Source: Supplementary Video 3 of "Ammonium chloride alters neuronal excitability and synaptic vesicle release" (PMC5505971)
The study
NH4Cl is routinely used to neutralise acidic compartments when imaging pH-sensitive fluorescent proteins. The authors test what it does to membrane potential, intracellular calcium and synaptic vesicles in dissociated rat hippocampal neurons (12-18 days in culture).

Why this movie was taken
It follows synaptic vesicle pH. Neurons were transfected with SypHTm, the vesicle protein Synaptophysin with pHTomato in its luminal domain. pHTomato is brighter when its surroundings are less acidic, and is still partly fluorescent at resting vesicle pH. Single greyscale widefield panel. The described protocol is about 1 min of normal Tyrode's saline, then 5 min each of 5, 10 and 50 mM NH4Cl, then 5 min of washout, with glutamate receptor blockers present. One image every 5 s; printed clock 0 to 1260 s. The "4K" label probably means normal saline (4 mM potassium). Scale bar 30 µm.

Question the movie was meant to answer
Does SypHTm fluorescence change during each NH4Cl concentration and the washout, and if so where, how fast and for how long?

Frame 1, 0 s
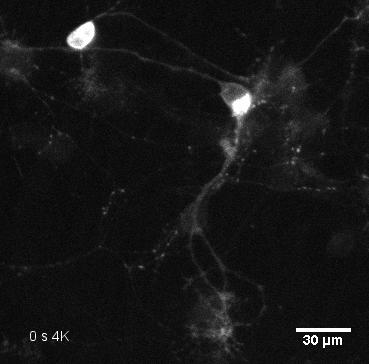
These transfected hippocampal neurons carry SypHTm, which places pHTomato inside any compartment that synaptophysin passes through. In a presynaptic bouton, the V-ATPase pumps protons into each vesicle, and the resulting gradient drives transmitter loading. From other work, the resting lumen sits near pH 5.5, where pHTomato is dimmed but not dark. Exocytosis opens the lumen to neutral saline and brightens the probe; endocytosis and reacidification dim it again. NH4Cl tests the same gradient without fusion: NH3 crosses membranes, binds luminal protons and should raise vesicle pH, while NH4+ may also act on the membrane potential through potassium pathways.

In normal saline, before any NH4Cl, the neurons show their resting distribution. Small, faint puncta strung along thin processes are probably boutons, their vesicles acidic and the probe mostly quenched. In the central neuron, a dim, rounded zone, probably the nucleus, is flanked by an intense mass at the base of the thick dendrite. This is probably Golgi and neighbouring secretory membranes, holding newly made SypHTm at a milder pH than vesicles. The second soma is bright almost throughout, perhaps from heavier expression. Both bright somata look near saturation, so the puncta and dimmer neurites should report alkalinisation better. One frame cannot separate pH from probe abundance.

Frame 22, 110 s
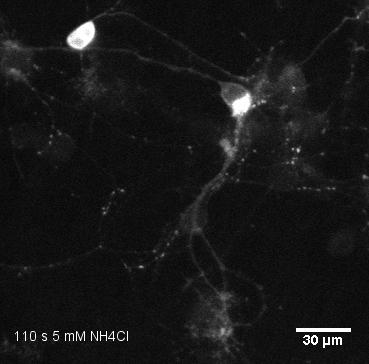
The boutons are beginning to lose some of their proton gradient in 5 mM NH4Cl, which the label starts at 65 s. Their SypHTm signal is flat through saline and still at baseline at 90 s; it turns upward at about 100 s and by 110 s puncta along the thin axonal branches are some 10-25% brighter, in the same places. This fits NH3 entering vesicles and binding luminal protons faster than the V-ATPase replaces them, relieving part of pHTomato's quenching. The lag of about 35-40 s is probably mostly bath exchange, since NH3 crosses membranes quickly.

The thick dendrite has risen only slightly and the central soma's nuclear zone not at all, as expected if acidic compartments respond first; the saturated somata cannot report. The puncta keep the same width as they brighten, so refocusing is not the main cause. Vesicle fusion could brighten boutons too, so the cause is not settled.

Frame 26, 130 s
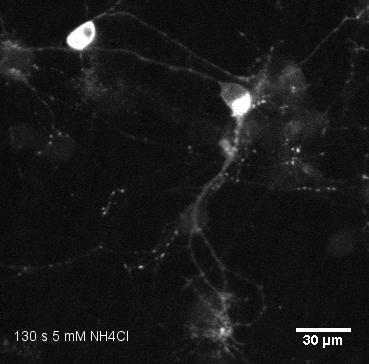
The boutons are still alkalinising in 5 mM NH4Cl, and this is the steep part of the response. SypHTm in the chain on the thin axon and in puncta across the field climbs from roughly 10-25% above baseline at 110 s to about 30-40% above at 130 s, half the final rise being reached near 120 s. Ammonia entry is therefore still outrunning V-ATPase pumping. Boutons rise together and in place without individual flares, as expected for a base arriving with the bath; asynchronous fusion could look similar.

The second soma changes too: a dim patch about 3 µm wide appears in it by 125 s, inside a bright rim, while the less bright part of the same soma brightens into saturation. The patch may be part of the nucleus, which excludes a membrane protein, becoming exposed as the cell changes shape, or a compartment swelling with trapped NH4+. A field-wide focus shift is a weaker explanation, because bouton sharpness does not change.

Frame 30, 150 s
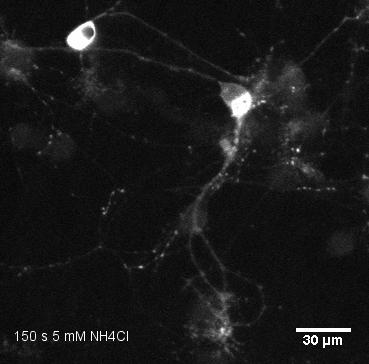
The boutons are now levelling off in 5 mM NH4Cl: the axonal chain and other puncta gain only a few per cent more SypHTm signal between 130 and 150 s, reaching about 1.3-1.4 times baseline. Ammonia entry, NH4+ leak and V-ATPase pumping are probably approaching balance. In other secretory cells, 10 mM NH4Cl raises granule pHTomato only about 1.5-fold (PMC4474633), so this rise could already be a large part of the probe's range. The clump of labelled membrane beside the bright bouton pair brightens as strongly, and the thick dendrite and the central soma's nuclear zone have begun to rise.

In the second soma the SypHTm-poor patch grows smoothly to about 6 µm, and by 150 s a dark spot about 1-2 µm across appears within the intense, probably Golgi-rich mass of the central neuron. In other cells, weak bases trapped as NH4+ draw water into acidic organelles and form vacuoles, which could exclude surrounding SypHTm membranes here. A nucleus exposed by cell swelling or a local shift in depth remains possible.

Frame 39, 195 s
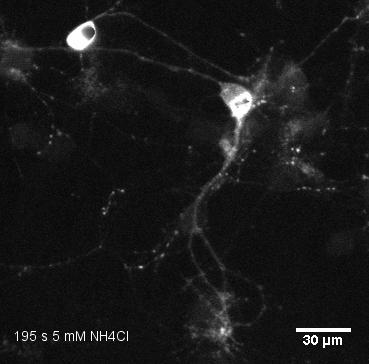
The boutons have reached a plateau of partial alkalinisation: SypHTm puncta sit near 1.4 times baseline from about 160 s to 195 s, with no sustained flare. Ammonia entry and V-ATPase pumping are therefore probably near balance.

The central soma changes most. Between 155 and 175 s, the small dark spot is joined by neighbours that merge into an irregular slit, and by 195 s it is about 8 µm long and 1.5-2 µm wide. A single rounded vacuole would not take this shape, though a row of swollen Golgi cisternae or endosomes could; a gap between secretory membranes or a fold of the nuclear border is also possible. The probable nuclear zone has brightened by about half since saline and is still rising, more slowly than the boutons did, as if membranes above and below the nucleus were alkalinising or moving into view. Out-of-focus neighbouring cells fade, which suggests some change in depth, yet bouton width is steady. In the second soma, the sharp-edged dim patch is now about 7 µm across and has thinned the cell's bright rim, so a nucleus or a swollen compartment both fit. Neither soma gives a clean pH readout.

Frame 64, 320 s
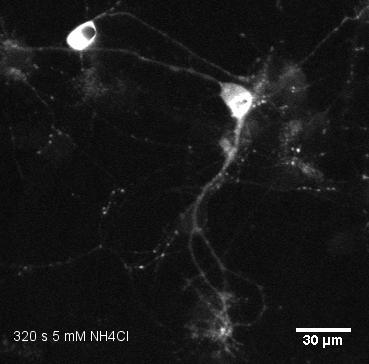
The boutons remain partly alkalinised through two further minutes of 5 mM NH4Cl. On average their SypHTm signal is flat, near 1.4 times baseline, with no flare: some puncta, such as the chain at the right, dim slightly while others, such as those on the thin left-hand axon, gain a little. There is thus no sign of general proton recovery by the V-ATPase or through NH4+ entry, although bleaching could conceal a small further rise. Out-of-focus cells fade early and then settle.

In the central neuron, the probable nuclear zone keeps brightening, to nearly twice its saline level, and a smooth process joining this soma also gains signal. This response takes minutes where boutons took under one, so it is not simply vesicle alkalinisation; slow pH change in secretory membranes or membrane redistribution may contribute. The slit becomes shallower and breaks up by 320 s, leaving a dark spot about 2 µm across as the clearest part. Filling with NH4Cl still present argues against steadily swelling vacuoles. The second soma's dim patch holds its size.

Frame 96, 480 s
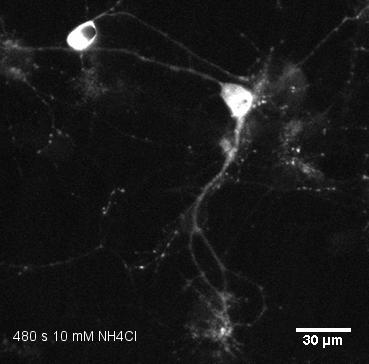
The boutons take a small second step of alkalinisation in 10 mM NH4Cl. The label changes at 365 s; SypHTm puncta stay at their 5 mM level until about 410 s, then brighten together by some 6%, with half the rise by 435 s and a peak by 455-480 s. The lag is close to that in 5 mM, so bath exchange probably sets both. Doubling ammonium adds far less than the first 5 mM did, either because stronger V-ATPase pumping or NH4+ entry offsets it, or because much of the accessible proton gradient was already gone. No bouton flares, so there is no sign of synchronous release.

The central soma's probable nuclear zone also brightens a little further after the switch, as do the thick dendrite and the second soma's surroundings, so less acidic membranes or the cytosol they face may be changing pH too. The slit is now reduced to a dark spot near 2 µm and a smaller one, and neither grows much. The second soma's dim patch widens slightly and thins the rim beside it, again in step with ammonium rather than drifting steadily.

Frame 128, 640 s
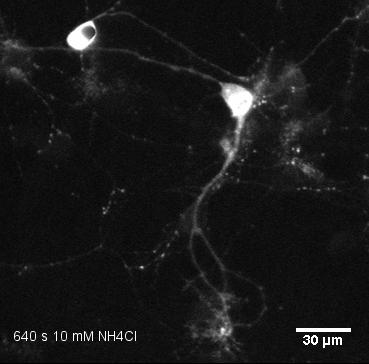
The boutons hold the slightly higher level they reached in 10 mM NH4Cl, drifting down by only about 3% between 480 and 640 s. SypHTm puncta stay in place, without flares. Ammonia entry and proton pumping therefore again look balanced; the slow sag may be bleaching, or a little proton recovery as NH4+ enters, which this record cannot separate. There is still no sign of synchronous release.

In the central neuron, the dark spots within the probable Golgi-rich mass fill until only faint traces remain, so these are not stable, growing vacuoles. The saturated region around them enlarges, and the probable nuclear zone keeps the brightness it gained, with a persistent bright spot about 2 µm across near the end of the soma away from the thick dendrite, perhaps a cluster of endosomes or other secretory membrane. The second soma's dim patch is almost unchanged, its rim slightly thicker.

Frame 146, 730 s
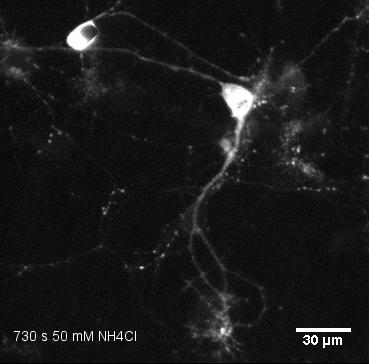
The boutons make a clear third step of alkalinisation in 50 mM NH4Cl. The label changes at 665 s; SypHTm puncta hold their 10 mM level until about 705 s, then brighten together within roughly 30 s, half of the rise being done by 725 s. By 730 s they are near 1.6-1.7 times the saline level, a gain of about 15% over 10 mM, in the same places and at the same width. The lag of about 40 s matches the earlier switches, so bath exchange probably times all three. More NH3 binds more luminal protons, so vesicles in 10 mM were evidently not yet fully neutral, or less acidic membranes now add their share.

The somata step up too. The thick dendrite and the central soma's probable nuclear zone brighten together with the boutons, and a row of dark spots reopens near the earlier slit from about 715 s. In the second soma the dim patch widens and breaks through the bright rim on one side. Opening of both at an ammonium step, without blurring of boutons, favours reversible swelling of a nucleus, organelle or cell over drift, though a local shift in depth is still possible.

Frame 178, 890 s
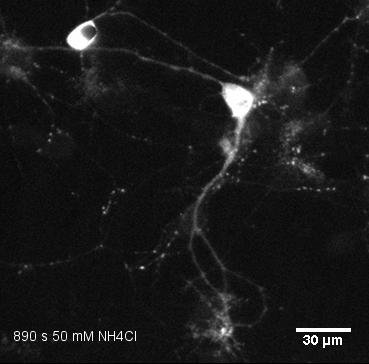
The boutons peak at about 1.65 times their saline brightness by 750-765 s in 50 mM NH4Cl, then decline slowly while ammonium stays, losing roughly 3-8% by 890 s. SypHTm puncta stay in place without flares, so synchronous release remains unsupported. Partial re-acidification by proton pumping and NH4+ entry could cause this sag, but so could bleaching; late in the interval the puncta on the thin left-hand axon also blur, so defocus takes part there.

The central soma continues to fill in. Its dark spots persist to about 785 s, then shrink to faint traces by 890 s, while the probable nuclear zone holds or slightly raises its brightness. As in 5 mM, spots that opened soon after an ammonium rise close while it is still present, so sustained vacuole swelling is unlikely; a transient volume change, such as osmotic swelling with recovery, remains possible. The second soma's dim patch recedes only a little and its rim stays open, so the two cells do not recover in step, which argues against one shared focal shift. Saturation still hides most of the somatic signal.

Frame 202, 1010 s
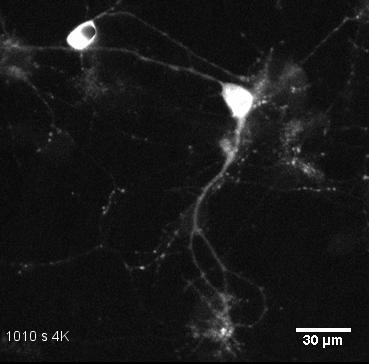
The boutons are starting to regain their proton gradient as NH4Cl washes out. SypHTm sags slowly through the last minute of 50 mM and holds for about 35 s after the label returns to saline at 965 s; from about 1005 s it begins to fall, and by 1010 s puncta along the thin axons are a few per cent dimmer, in the same places. As external NH3 falls, luminal NH4+ should release a proton and leave as NH3, which with V-ATPase pumping would re-acidify vesicles and quench pHTomato. The lag matches those of the three ammonium steps, so bath exchange probably sets it. Puncta had already softened before the switch and do not blur further now, so defocus explains the sag better than this new fall.

The thick dendrite begins to dim at the same time. The central soma stays saturated and its last dark traces fill in, starting before washout, so their closure does not depend on ammonium removal. The second soma's dim patch starts to shrink and regains a clearer rim, which does coincide with ammonium leaving.

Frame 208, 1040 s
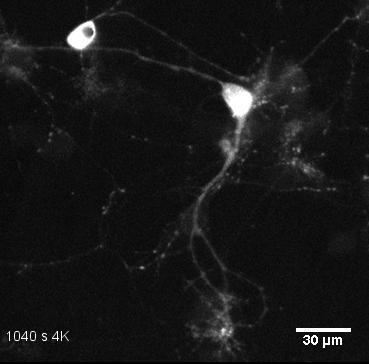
The boutons are now in the steep phase of recovery from NH4Cl, consistent with vesicles regaining their proton gradient. Between 1010 and 1040 s, SypHTm puncta along the axons and in the clump beside the central neuron fall from about 1.45 to 1.3 times baseline, in place and with no flare; half of the washout loss is complete by about 1040 s. A decline over tens of seconds fits NH3 leaving as the bath clears, plus V-ATPase pumping.

The central soma falls with them: from about 1020-1025 s its probable nuclear side drops below saturation and regains a mottled texture, while the probable Golgi-rich mass stays saturated. The thick dendrite dims over the same seconds. Secretory or endosomal membranes may be re-acidifying, which supports a pH contribution to their earlier brightening. In astrocytes and endothelial cells, ammonium removal also acidifies the cytosol (PMC5414667), which could help.

The second soma's dim patch shrinks inside a thicker bright rim, following the same washout. Bouton width is unchanged meanwhile, so defocus is a minor part of this drop.

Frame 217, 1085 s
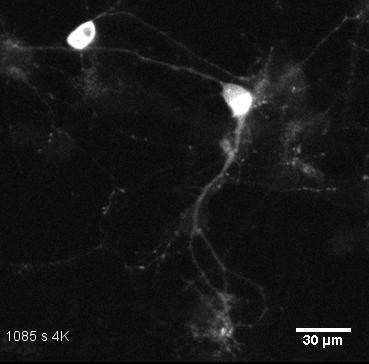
The vesicles have regained most of the proton gradient that ammonium had removed. SypHTm puncta slow their fall and reach about 1.1 times the saline level by 1085 s, in place, some two minutes after the label changed. In the central soma, the saturated region retreats steadily toward the thick dendrite, leaving a mottled, unsaturated nuclear side, which remains nearly twice as bright as before ammonium. The second soma starts to leave saturation in places, and its dim patch becomes small, shallow and less sharply bounded.

The thick dendrite and smooth neurites have fallen along with the boutons, losing much of what they gained, which vesicle re-acidification alone would not explain. In other cells, NH4+ left in the cytosol after washout releases protons and acidifies it, with slow recovery (PMC5414667), and ER pH probably follows. pHTomato, half-protonated near neutral pH, would dim there as well. Bleaching and focus may add to the loss, but neither readily explains why boutons, dendrite and somata turned down together shortly after washout.

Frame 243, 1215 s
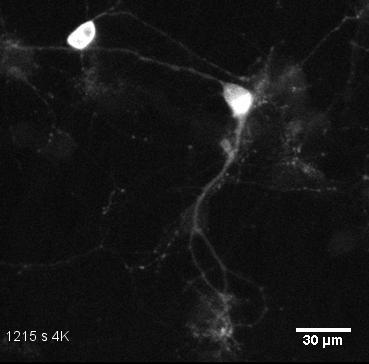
The neurons first pause in their recovery and then dim again. From about 1095 to 1190 s SypHTm in the boutons holds near 1.1 times the saline level, even recovering slightly late in the pause; after about 1195 s it drops by roughly a tenth within 20 s, back to the saline level by 1215 s. The second soma follows the same sequence: its dim patch, nearly closed by 1130 s, deepens again until 1190 s and then closes. In other work, vesicles re-acidify within seconds to tens of seconds once ammonia is gone, so a two-stage course suggests that the bath cleared unevenly, leaving traces of ammonium that were removed later; this is a guess. Lingering cytosolic acidification could also contribute.

In the central soma, the nuclear side holds and then falls a little further below saturation, while the probable Golgi-rich mass at the dendrite base stays saturated. The thick dendrite and the labelled clump drop in the late phase too, so the loss is not specific to acidic vesicles. Bleaching should be gradual and cannot explain the sudden turn; some defocus could. No bouton flares, so washout still shows no synchronous release.

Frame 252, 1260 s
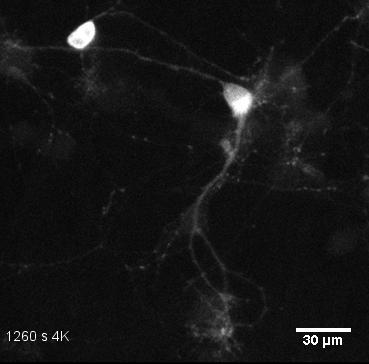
The neurons end the recording with SypHTm still falling, about five minutes into washout. Puncta along the thin axons stay in place but finish some 10-15% below their saline level, with no flares. In the central soma, the saturated zone retreats further toward the thick dendrite and its edge becomes mottled, so even the probable Golgi-rich mass begins to dim, yet the nuclear side is still clearly brighter than before ammonium. The second soma regains the mottled look it had in saline, and its dim patch is hard to distinguish.

Vesicles have probably rebuilt their proton gradient by now. Ending below the start could reflect bleaching, defocus, or vesicle and cytosolic pH dipping below rest.

Overall, boutons alkalinised about 1.4-fold in 5 mM NH4Cl, gained about 6% more in 10 mM and about 15% more in 50 mM, and lost it on washout. Each change began about 40-55 s after its label and took under a minute or so, which supports a pH effect carried by the bath. Saturation prevents measuring the somata, and slow, balanced vesicle fusion remains possible.

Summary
Synaptophysin carries pHTomato into the lumen of synaptic vesicles, where V-ATPase proton pumping keeps the probe partly quenched. NH3 should enter, bind protons and relieve that quenching. In saline (0 to 60 s) boutons were faint and steady, while both bright somata were near saturation. In 5 mM NH4Cl (from 65 s) boutons began to brighten at about 100 s, reached half their rise by 120 s and held about 1.4 times baseline from about 160 s. In 10 mM (from 365 s) they gained about 6% more between 410 and 455 s. In 50 mM (from 665 s) they gained about another 15% between 705 and 745 s, peaked near 1.65 times baseline and then sagged slowly. After washout (from 965 s) they fell steeply from about 1005 to 1070 s, paused near 1.1 times baseline until 1190 s, and dropped again to end 10-15% below the start.

The thick dendrite and the central soma's probable nuclear zone also rose in steps and fell on washout; the nuclear zone additionally rose slowly through 5 mM and ended brighter than it began. In the second soma, a dim patch opened by 125 s, widened in 10 and 50 mM, shrank on washout and was nearly gone at 1260 s.

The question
The movie largely answers it. SypHTm brightens in boutons at every NH4Cl concentration and dims on washout (90 versus 150-195 s; 400 versus 480 s; 690 versus 730-760 s; 1005 versus 1085 s). Each response starts about 40-55 s after its label and is mostly complete within 30-65 s, so bath exchange probably sets the speed. The rise lasts while ammonium is present, with a slow sag in 10 and 50 mM. Most of the gain comes in 5 mM; in insulin-secreting cells, 10 mM raises granule pHTomato about 1.5-fold (PMC4474633), so the probe's range may be partly used up. Puncta do not sharpen at the steps, so focus does not cause them. Vesicle alkalinisation is the likeliest cause; slow fusion balanced by endocytosis is not excluded. Somata change too, but saturation prevents measurement.

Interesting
First, the second soma's dim patch grows with each ammonium step and closes on washout, thinning the rim beside it while boutons keep their width. This favours reversible swelling of the nucleus, an organelle or the cell over drift; confidence is moderate, because the soma is saturated. In endothelial cells, but not astrocytes, NH4Cl raises cell volume (PMC5414667). Z-stacks at lower exposure with nuclear, lysosomal and cytosolic volume markers would decide.

Second, dark gaps in the central soma's probable Golgi mass open in 5 mM (150-195 s), fill by 640 s, reopen in 50 mM (715-745 s) and fade by 890-940 s. Transient Golgi or endosome swelling with recovery is possible, but confidence is low. Confocal imaging with Golgi and endosome markers, with osmotic controls, would test it.

Third, recovery comes in two stages, and boutons end below their starting level. Uneven bath clearance, cytosolic acidification or bleaching could contribute; GABAergic vesicles can also acidify below their resting level after activity (PMC6287022). A saline-only recording, a cytosolic pH sensor and a final pH calibration would distinguish them.

